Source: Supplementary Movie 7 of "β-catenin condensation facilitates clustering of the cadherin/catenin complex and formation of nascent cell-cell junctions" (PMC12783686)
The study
The authors ask how β-catenin, which binds E-cadherin and links it through α-catenin to actin, affects the organisation of cadherin complexes at the cell cortex. They combine purified proteins with live imaging of cultured cells, including cells carrying β-catenin mutants.

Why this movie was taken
It is part of the basic description of β-catenin in unperturbed HCT116 human colorectal cancer cells. β-catenin is tagged with mEGFP at its own gene; no drug or mutant is mentioned for this movie. It is a single greyscale panel, where brighter means more mEGFP-β-catenin. The paper calls small bright spots of this signal at the cortex clusters. The field is strongly magnified, so single pixels are visible, and no other cell structure is marked. The text does not say whether this field is a cell-cell contact or a free membrane. The clock is hours:minutes:seconds and runs from 00:00:00 to 00:02:10 in 27 frames, about 5 s apart if evenly spaced. Scale bar 1 µm.

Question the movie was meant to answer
How do small spots of β-catenin at the cell cortex behave over about two minutes?

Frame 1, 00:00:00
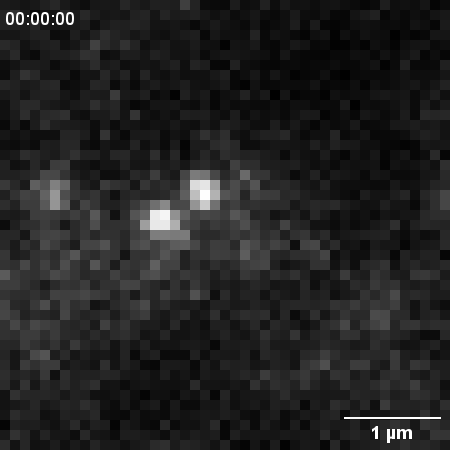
Β-Catenin binds the cytoplasmic tail of E-cadherin almost as soon as the receptor is made, and through α-catenin it couples that receptor to cortical actin. Cadherins on neighbouring cells bind in trans and pack side by side in cis, so complexes at the membrane are known to gather into clusters held or moved by the actin cortex. A separate cytosolic pool of β-catenin is normally kept low by the destruction complex, although HCT116 cells carry a stabilising β-catenin mutation on one allele, so some diffuse protein is expected. Because mEGFP sits on the endogenous gene, brightness reports β-catenin itself; E-cadherin's presence in each spot is inferred.

At the start, the cortex already holds two compact, strongly enriched β-catenin clusters about half a micrometre apart, with a weaker one roughly a micrometre from the nearer of them. The bright pair are each only about 0.3–0.4 µm across, close to the optical limit, so the real assemblies may be smaller. Around them lies faint, uneven signal, probably dispersed complexes plus cytosolic protein, though noise contributes. One frame cannot separate adhesive clusters from endocytic vesicles carrying cadherin–catenin complexes. The movie can now test whether these clusters stay put, move, fuse, split, or exchange material with their surroundings.

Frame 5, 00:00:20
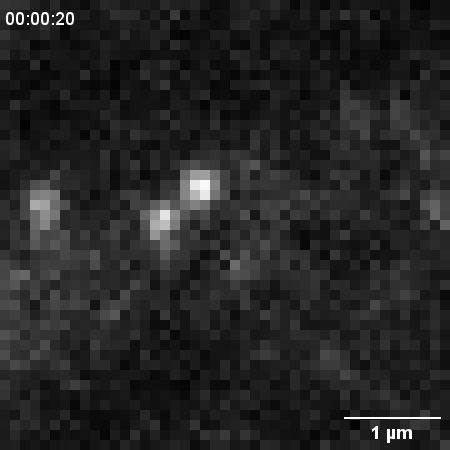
The bright β-catenin pair behaves as two separate, anchored assemblies: over 20 s each shifts by no more than about 0.1 µm, and they remain roughly half a micrometre apart without merging. Single membrane proteins diffusing freely would typically wander a micrometre or so in this time, so something restrains these clusters, probably α-catenin's link to actin, trans-adhesion if this is a contact, or simply their size.

The weaker cluster is more mobile. It creeps about 0.15 µm (about 8 nm/s), mostly sideways to the line joining it to the pair, and becomes somewhat broader and brighter. Because the pair does not move with it, this is local motion, perhaps slow cortical actin flow; it looks slower than typical motor-driven vesicle transport, though a tethered vesicle remains possible.

Meanwhile the member of the pair nearer this cluster elongates and its signal falls by about a fifth while its partner stays bright, which argues against bleaching alone. It may be losing complexes or tilting out of focus; no transfer between clusters is visible.

Beyond the pair's far member, a region almost empty of β-catenin at the start takes on faint, diffuse signal. Membrane carrying dispersed complexes is probably spreading or coming into focus there.

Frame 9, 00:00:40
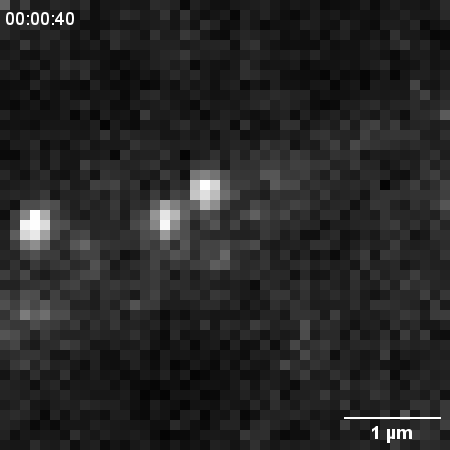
The outlying cluster is probably gaining β-catenin. Dimmer than the pair at 20 s, it brightens in steps and by 40 s holds more signal than either of them, while its broad profile tightens into a compact spot. Its total signal rises about 1.6-fold in these 20 s and more than doubles from the start, so tighter packing of complexes already there cannot explain the change. No second bright cluster visibly joins it; if this is growth, cadherin–catenin complexes probably arrived singly or in small groups from the dispersed pool. The steady pair argues against a field-wide focus change, but this cluster could have moved into focus on its own.

It also keeps creeping on the same heading, another 0.2 µm at roughly 10 nm/s, so gaining signal has not anchored it; slow actin flow remains a plausible guess. The pair stays about 0.5 µm apart, too far for contact to drive fusion, and its nearer member is bright and compact again by 25 s.

A much weaker β-catenin spot, about 0.8 µm from the pair's far member, stands out at 25–35 s, probably a smaller cluster or a vesicle.

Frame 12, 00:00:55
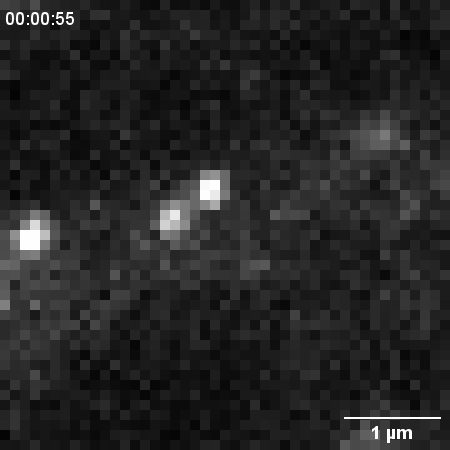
The outlying cluster holds the β-catenin it appeared to gain: its total signal stays level from 40 to 55 s, and it remains the brightest or nearly so. That persistence favours a stable assembly over a passing focus change, though its near-saturated core could hide some further growth. It still drifts, by about 0.1 µm in 15 s, on almost the heading it has kept from the start, for a total of roughly half a micrometre in 55 s. So straight a path at about 9 nm/s suits slow, local actin flow better than random wandering, although nothing here marks actin.

The pair stays about 0.5 µm apart, neither fusing nor separating. Its nearer member dims modestly, within its usual fluctuation.

About 1.8 µm beyond the pair's far member, the diffuse β-catenin that has spread into this region brightens into a broad, weak patch by 55 s. This could be complexes starting to gather, but a structure drifting into focus would look alike, and only persistence or compaction would support a new cluster. A broader β-catenin-rich body also begins to appear at the edge of the field, about 3 µm from the pair.

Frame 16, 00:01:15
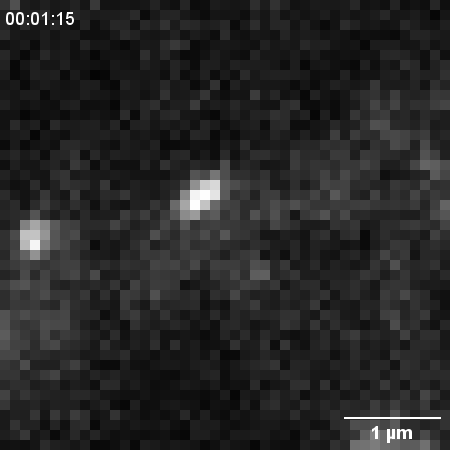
The two paired β-catenin clusters come together and probably fuse. Their centres close from about 0.5 to 0.3 µm between 55 and 65 s, a continuous bridge fills the gap, and by 75 s one elongated body remains. Its total signal stays close to that of the two clusters combined, so neither simply vanished. The member nearer the outlying cluster does nearly all the moving, at roughly 15 nm/s, while its partner hardly shifts: one was free to move while the other stayed restrained.

Binding between complexes cannot pull across such a gap, so cortical actin flow, local contraction or constrained wandering probably brought them together. Cis, trans or actin-mediated links could then hold them, or weak multivalent contacts could let them coalesce like condensates; such contacts cluster cadherin-23 on membranes (PMC10024700). At this resolution, true coalescence and two touching clusters look alike. Staying together and rounding up would favour coalescence.

The outlying cluster stops drifting. Its signal, level since 40 s, drops by about a fifth at 75 s, beyond its earlier fluctuation; it may be losing complexes or focus. The faint patch beyond the pair fades back to its diffuse surroundings by 65 s without compacting, giving no sign yet of a new cluster.

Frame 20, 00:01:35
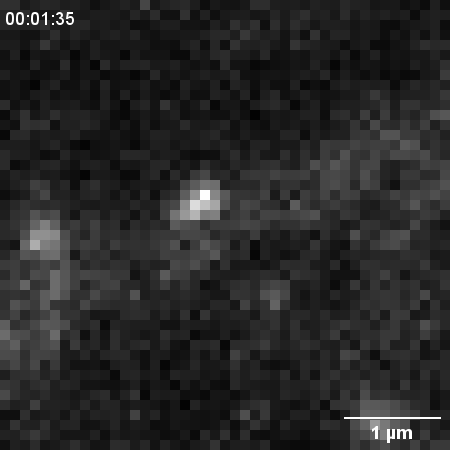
The joined β-catenin clusters stay together, strengthening the case for coalescence. The combined body remains undivided for 20 s and barely moves, so some bond or shared actin anchor probably holds its halves. It is brightest at 80 s but does not round up: it stays about 0.45 µm long and 0.28 µm wide, more elongated than the nearly round outlying cluster was. Mixing is therefore incomplete or unresolved, and two tethered clusters remain possible. At 85 s a weak lobe of β-catenin shows on the side from which the mobile member came.

A much weaker β-catenin spot, about 1 µm away, stays visible intermittently and creeps roughly 0.25–0.3 µm farther from the joined body, at about 10–15 nm/s. It is probably a smaller cluster or a vesicle. Its motion beside a nearly stationary neighbour again points to local forces or constrained wandering rather than whole-cortex drift.

The outlying cluster keeps fading. It looks sharper at 85 s, but its total signal never regains the 40–70 s level and by 95 s is a little over half of it; it also creeps about 0.1 µm back toward the joined body. The joined body dims too at 95 s, so focus could contribute there, but not to the earlier decline. Loss of complexes, or this cluster alone leaving focus, could explain it.

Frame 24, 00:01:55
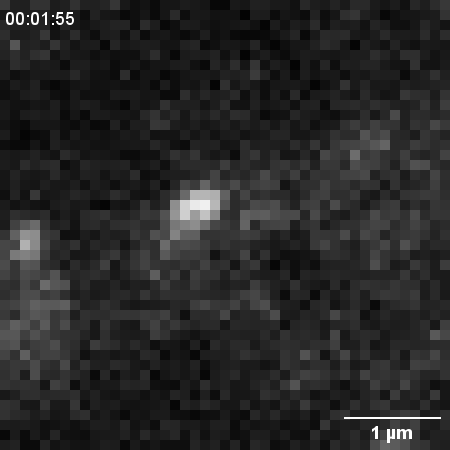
The joined β-catenin body, still undivided about 40 s after its halves met, keeps nearly all its signal but lengthens instead of rounding up. It is about 0.45 µm long at 95–105 s and 0.55 µm at 110–115 s, as a weak lobe strengthens on the side from which its mobile half came. The halves are probably held together but still rearranging; the lobe could be complexes arriving, leaving or merely lying nearby.

The weak spot beside this body fades from view. Distinct at 100 s, it doubles back by about 0.2 µm and by 115 s cannot be told from background. The joined body stays bright, so bleaching alone is unlikely. A small cluster may have dispersed its complexes, or a cluster or vesicle may have left focus. Its reversal favours constrained wandering over directed flow.

The outlying cluster sharpens at 100 s and stays compact, so it has not yet come apart, but it holds only about 60% of the signal it had at 40–70 s. With the joined body's signal preserved, gradual loss of complexes or a local focus shift fits better than bleaching. It moves about 0.2 µm farther from the joined body, mostly between 100 and 105 s, which suggests an intermittent release or pull by local actin.

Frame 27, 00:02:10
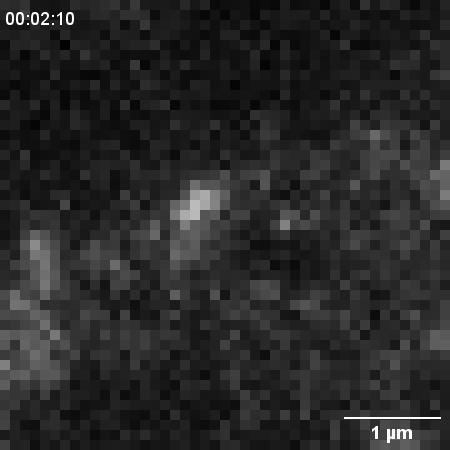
The outlying β-catenin cluster loosens. Compact but weakened at 115 s, it spreads into a broad, weak patch by 120 s and is a dim streak at 130 s. Bleaching would dim it without spreading it, so its complexes probably dispersed, perhaps as cis packing or actin anchorage weakened. This completes a decline that began at about 75 s, although a local focus shift remains possible.

The joined body stays undivided and nearly still, about 55 s after its halves met. Its peak falls by about a third between 115 and 130 s but its total signal by only about 15%, while it broadens to roughly 0.6 µm long: it is mostly spreading rather than losing β-catenin. The weak lobe stays beside the core through 130 s. Complexes may be leaving the core or gathering there; brightness alone cannot tell.

A small spot reappears at 120 s, about 0.2 µm from where the weak spot was last clear at 110 s, is brightest at 125 s about 1.1 µm from the joined body, and is gone at 130 s. It is probably the same cluster or vesicle moving in and out of focus, which weakens the case that it had dispersed; a new, short-lived cluster is also possible.

Over two minutes, then, the clusters look like dynamic assemblies: locally restrained, able to meet and stay joined, and able to lose compactness.

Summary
Β-Catenin binds E-cadherin's tail and, through α-catenin, couples it to cortical actin. Cis and trans cadherin binding and actin anchorage are known to gather these complexes into clusters. Here, β-catenin starts in two compact clusters about 0.5 µm apart, plus a weaker outlying one. The pair keeps its spacing until 55 s, while the outlying cluster creeps in a nearly straight line at roughly 10 nm/s and more than doubles its signal by 40 s, probably by gaining complexes. Between 55 and 75 s one paired cluster travels to the other and they probably fuse, perhaps brought together by local actin forces; their combined signal is preserved. The joined body stays undivided to 130 s, about 55 s after meeting, but never rounds up: it lengthens on the side its mobile half came from and spreads. The outlying cluster loses about 40% of its signal from 75 s to 115 s, then spreads into a dim streak. A weaker spot wanders in and out of view. The clusters therefore appear locally restrained but not permanent.

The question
The movie answers partly. β-Catenin clusters persist for a minute or more, move slowly and independently, and can join: two separate clusters at 0 and 40 s are one elongated body at 75 s, still undivided at 95 and 130 s. They also change in content and compactness: the outlying cluster gains signal to 40 s, holds it to 70 s, fades from 75 s and is a streak at 130 s. Joining is the clearest event, and the preserved total signal shows that neither cluster simply vanished, but true coalescence cannot be told from tight apposition near the optical limit. Growth and dispersal are less certain because focus could contribute. One small field cannot show how common these behaviours are, or their cause.

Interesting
1. The joined body forms where the steadier cluster sat; its partner did nearly all the travelling, at about 15 nm/s. Only later does the joined body's centre shift, by about 0.15 µm. Anchorage may differ between clusters, with one acting as a docking site. The motion is clear, the cause a guess. In the paper's companion cytochalasin D movie, bright β-catenin spots remain 30 min after actin disruption, so actin may matter more for moving clusters than for holding them together. Image actin and α-catenin simultaneously, then perturb actin or myosin.

2. The joined body stays elongated for about 55 s, roughly 1.5–1.8 times longer than wide, against about 1.2 for a single cluster. In the companion movie of purified β-catenin, α-catenin and E-cadherin tails, fusing droplets become nearly round within seconds. The cellular halves may instead be tethered, gel-like or actin-bound. Confidence is low to moderate given the resolution. Super-resolution imaging, and photobleaching or photoconverting one half, would test mixing.

3. Diffuse β-catenin changes around the clusters. It lies beside the outlying cluster from the start and strengthens modestly by 95 s, while that cluster fades; beyond the pair it rises from almost nothing over the first 50 s. Dispersing complexes could feed it, or membrane may be spreading or entering focus. Confidence is low. A membrane marker, E-cadherin label and z-stacks would discriminate.

